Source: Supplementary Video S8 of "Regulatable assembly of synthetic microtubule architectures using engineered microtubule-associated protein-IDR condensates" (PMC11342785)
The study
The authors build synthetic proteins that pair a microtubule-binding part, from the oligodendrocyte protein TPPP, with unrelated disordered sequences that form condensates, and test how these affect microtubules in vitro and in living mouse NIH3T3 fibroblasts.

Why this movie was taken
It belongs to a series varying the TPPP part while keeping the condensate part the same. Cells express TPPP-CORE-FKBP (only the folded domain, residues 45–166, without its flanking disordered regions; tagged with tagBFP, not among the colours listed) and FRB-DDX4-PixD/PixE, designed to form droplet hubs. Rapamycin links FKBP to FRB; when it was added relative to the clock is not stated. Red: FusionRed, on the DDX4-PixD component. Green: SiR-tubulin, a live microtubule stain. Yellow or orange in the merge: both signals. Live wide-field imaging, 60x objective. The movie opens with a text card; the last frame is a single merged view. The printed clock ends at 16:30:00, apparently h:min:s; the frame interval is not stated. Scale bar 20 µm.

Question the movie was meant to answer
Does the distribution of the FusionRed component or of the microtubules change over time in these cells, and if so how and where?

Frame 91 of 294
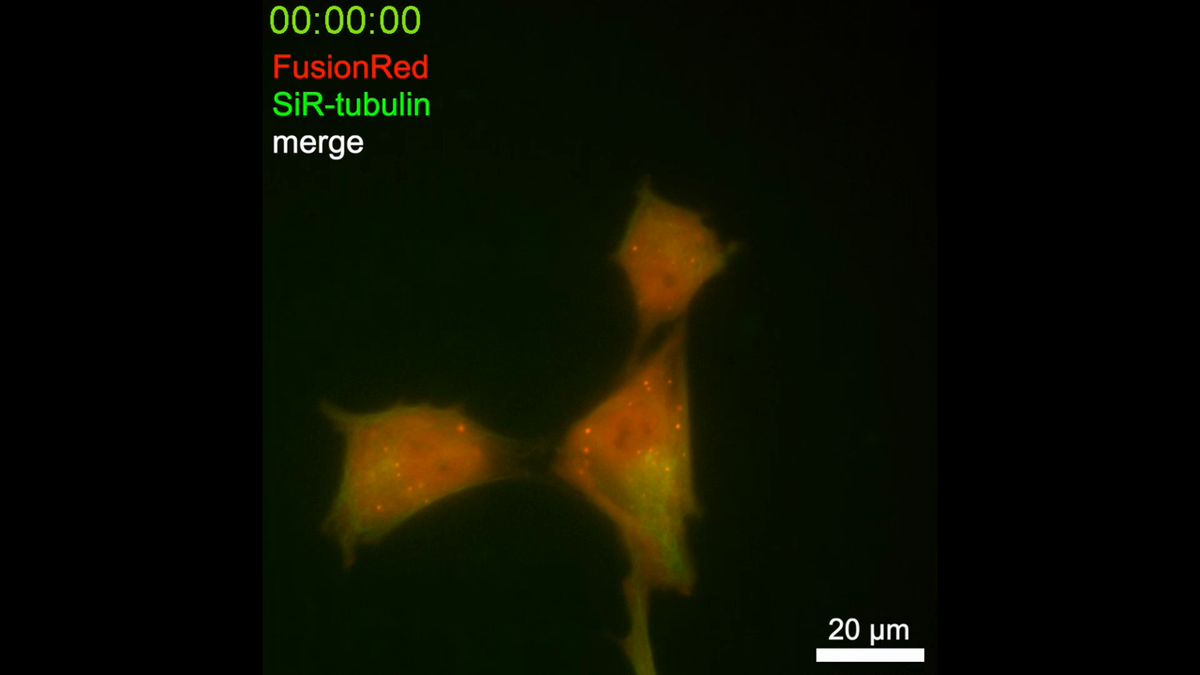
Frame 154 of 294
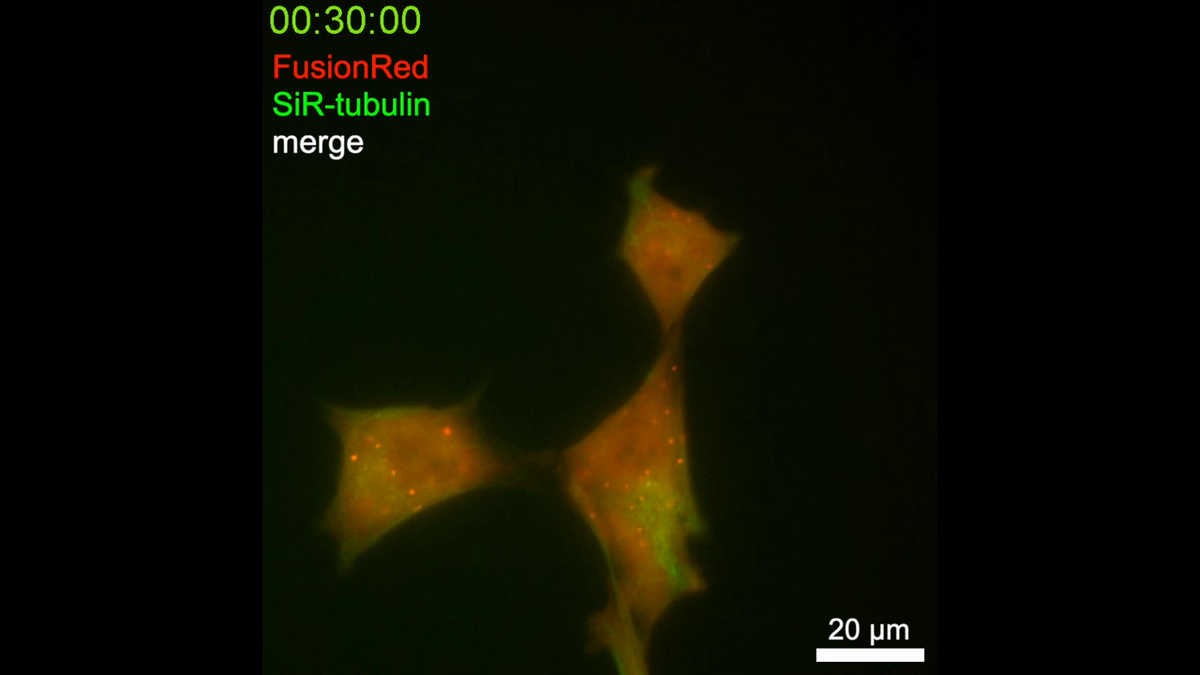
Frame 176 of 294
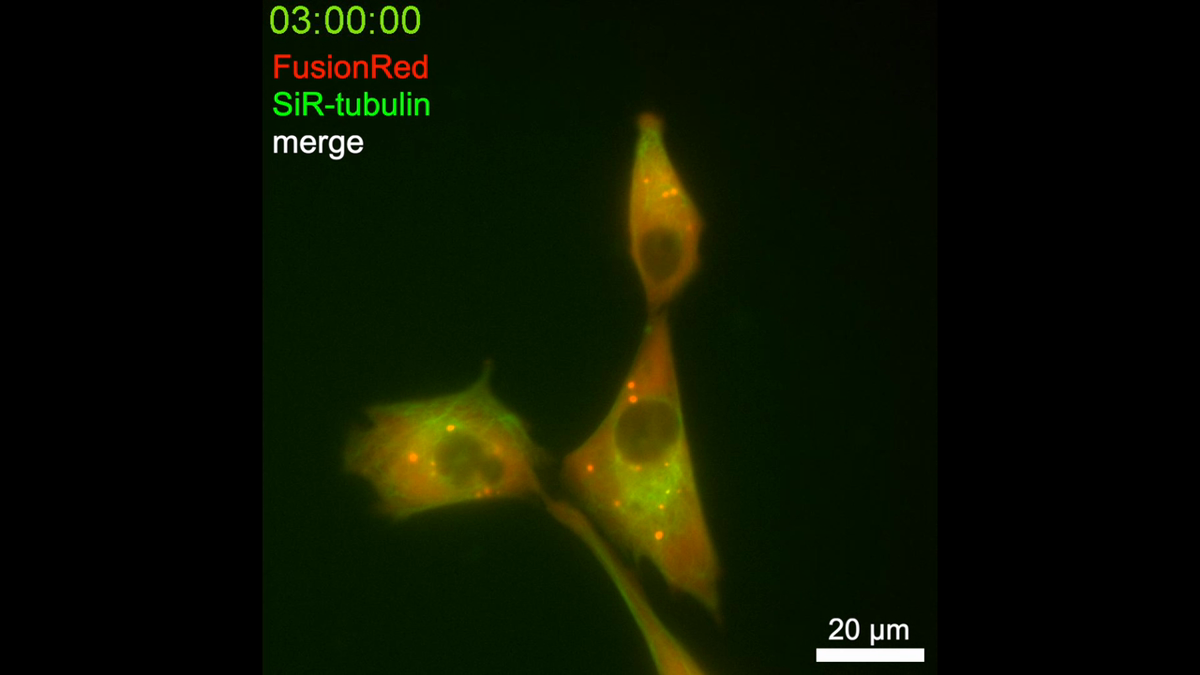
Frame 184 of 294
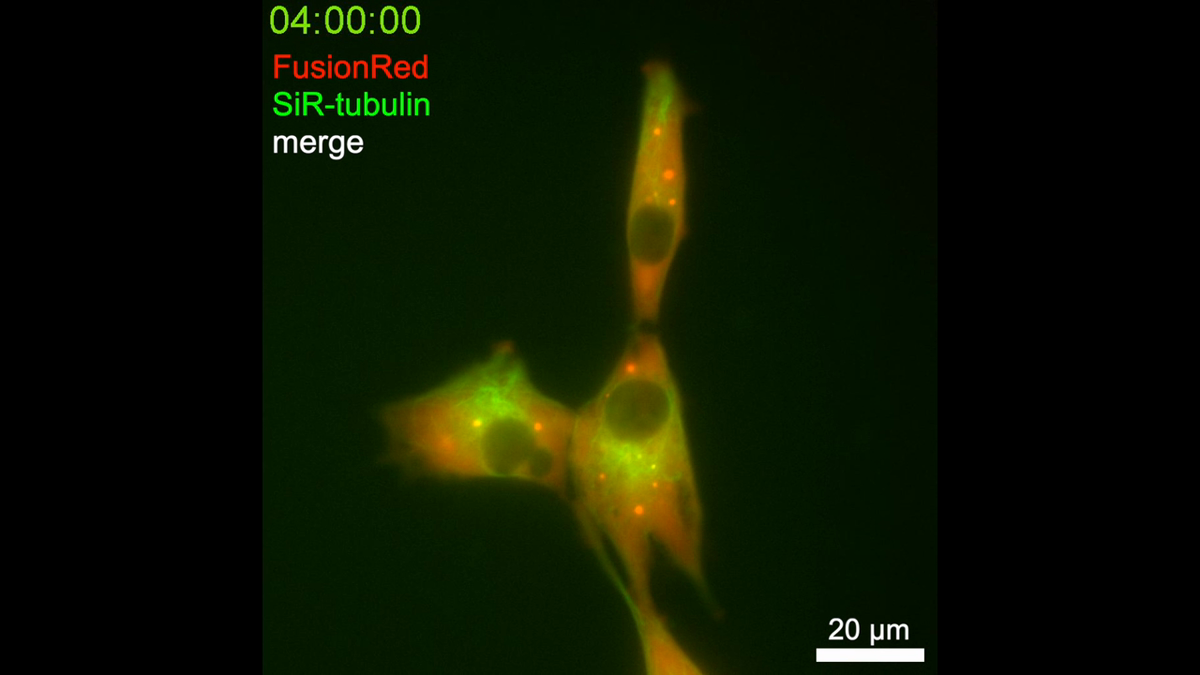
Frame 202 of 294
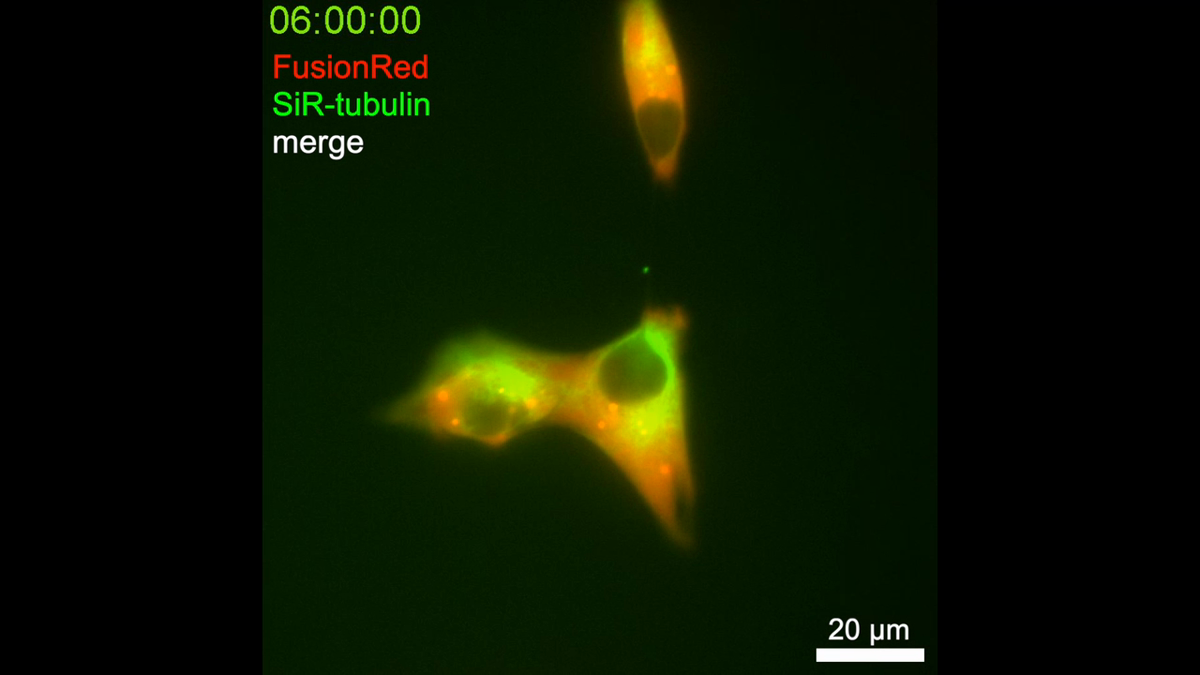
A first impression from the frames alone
The hub protein drains from nuclei within about two hours while the cytoplasm keeps its signal. Seen: FusionRed starts as bright in the nuclei as in the cytoplasm or brighter. It begins to fall by 0.5 h, and all three nuclei are clearly dark by 2 h. The upper and left nuclei empty before the central one. Cytoplasmic hubs become clearer over the same period. Bleaching should dim both compartments, so it does not explain this. Inference: rapamycin linkage to a cytoplasmic core could hold the protein outside the nucleus, or PixD-PixE assemblies could grow too large for nuclear pores. Nuclear exit might therefore be a simple live readout of coupling or assembly that works even when no filament is coated. The different start times suggest the rate depends on expression level or partner ratio.

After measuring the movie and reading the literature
Hub protein leaves nuclei after probable rapamycin addition
In 3 of 3 fibroblasts in one movie, a red-tagged synthetic droplet protein that starts out filling the nucleus loses about 40-46% of its nuclear signal within two hours of what is probably the moment of rapamycin addition, while most of the signal around the nucleus remains; the cause is untested.

No control in the deposited movies tests the cause, so what follows separates a seen change from an inferred mechanism.

Seen, in 3 of 3 cells of one field: FusionRed on the DDX4-PixD component starts as bright in the nucleus as around it or brighter (nucleus/cytoplasm 1.08-1.27), and by 2 h the ratio is 0.65-0.70. Absolute nuclear signal falls to 0.54-0.60 of its start. Perinuclear cytoplasm is kept in the upper and left cells (1.14, 0.97; total red +9% and -3%) but drops to 0.83 in the central cell, so the reader's 'cytoplasm keeps its signal' holds for 2 of 3.

Focus and shape needed checking because nuclei also darken in the SiR-tubulin display. About 0.15-0.2 of red leaks into that green; with it removed, green over the nuclei changes little for 1.5 h while red falls 40%. The leak estimate is partly drawn from the same nuclei, and green contrast does decline, so shape or focus probably adds something, especially after 2 h. The claim that cells empty at different times is not supported: nuclear signal at 1 h is 0.71, 0.66 and 0.71 of start.

The text passages read do not mention this, but Supplementary Fig. 9g-i pictures it: nucleus red before rapamycin, with Citrine-PixE and tagBFP-core already low there, then darkening from 3 s to 4 h after rapamycin. The cell resembles the movie's left cell, which would place rapamycin near time 0 (inference) and means the figure is not a repeat.

The simplest account, about 55%, is that an unpaired FRB-DDX4-FusionRed-PixD pool is held outside the nucleus once rapamycin links it to a cytoplasm-biased partner, as in the known anchor-away method (abstracts). Against it, nuclei are dark without such coupling in the PKA-circuit movie and before rapamycin with other TPPP variants, and the FUS cell in Fig. S8 does not clearly empty. The main rival, about 25%, is that blue light in a four-colour snapshot released PixD, which then rejoined hubs; hub pixels do double in the first hour.

None of the 5 other movies opened shows the change, but none uses this construct. It is a genuine, pictured but unremarked behaviour of modest interest. The deciding test is vehicle versus rapamycin with tagBFP and Citrine followed and blue exposure matched.

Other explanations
1. PixD-PixE reassembly after blue light, about 25%. PixD/PixE separates in blue light (established knowledge, not checked in a paper here) and Methods list 405 and 488 nm imaging; a four-colour snapshot before the movie could free PixD, which later rejoins cytoplasmic PixE. For: hub pixels rise from 212 to 465 in the first hour (this count depends on focus and does not rise further: 437, 402). Against: hubs are present in the 'before' image, and C-CORE and N-CORE cells shown in the same channels already have dark nuclei.
2. Drug or handling effects without linkage to the core (mTOR inhibition, endogenous FKBP12, synthesis and turnover), about 12%. Near-constant total in 2 cells fits redistribution, but balanced synthesis and nuclear loss would look the same. Untested.
3. Defocus, rounding or bleaching as the main cause, about 8%. For: central-cell cytoplasm dims, green contrast falls. Against: corrected nuclear green changes little to 1.5 h, red nuclear edges sharpen, and red in two cells' cytoplasm does not fall meaningfully. Shape probably contributes to the decline after 2 h.

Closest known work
PMC11342785 (source, opened): same constructs, pictured in Fig S9g-i, not described or measured. This is the nearest opened paper. What is left as new: the measured time course in 3 cells and the near-equal fractional loss.
PMC3641059 (opened; only the abstract passage returned): FKBP/FRB translocation as a live-cell readout of protein complexes. Same use of induced relocation as a readout; it does not, in the passage seen, concern nuclear loss of a condensate protein.
PMC13615496 (not opened; abstract): describes anchor-away as nuclear depletion by rapamycin-induced tethering to cytoplasmic anchors in yeast. Same principle; differs in using a designed anchor.
PMC10900876 (not opened; abstract): anchor-away in Candida albicans; same principle.
Two searches for PixD/PixE droplets found no relevant paper, which is weak evidence of absence.

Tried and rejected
Bleaching as sole cause (cytoplasm and total kept in 2 cells; not excluded as a contributor in the central cell). Focus or thinning as sole cause (corrected nuclear green nearly flat to 1.5 h). The parallel fall in nuclear SiR-tubulin ratio as a real nuclear change: explained by red leak plus rising cytoplasmic green. Different emptying rates between cells: gone in absolute nuclear signal. Fig S9h as an independent repeat: probably the same cell. S4-S7 as negative controls: constructs and starting states differ.

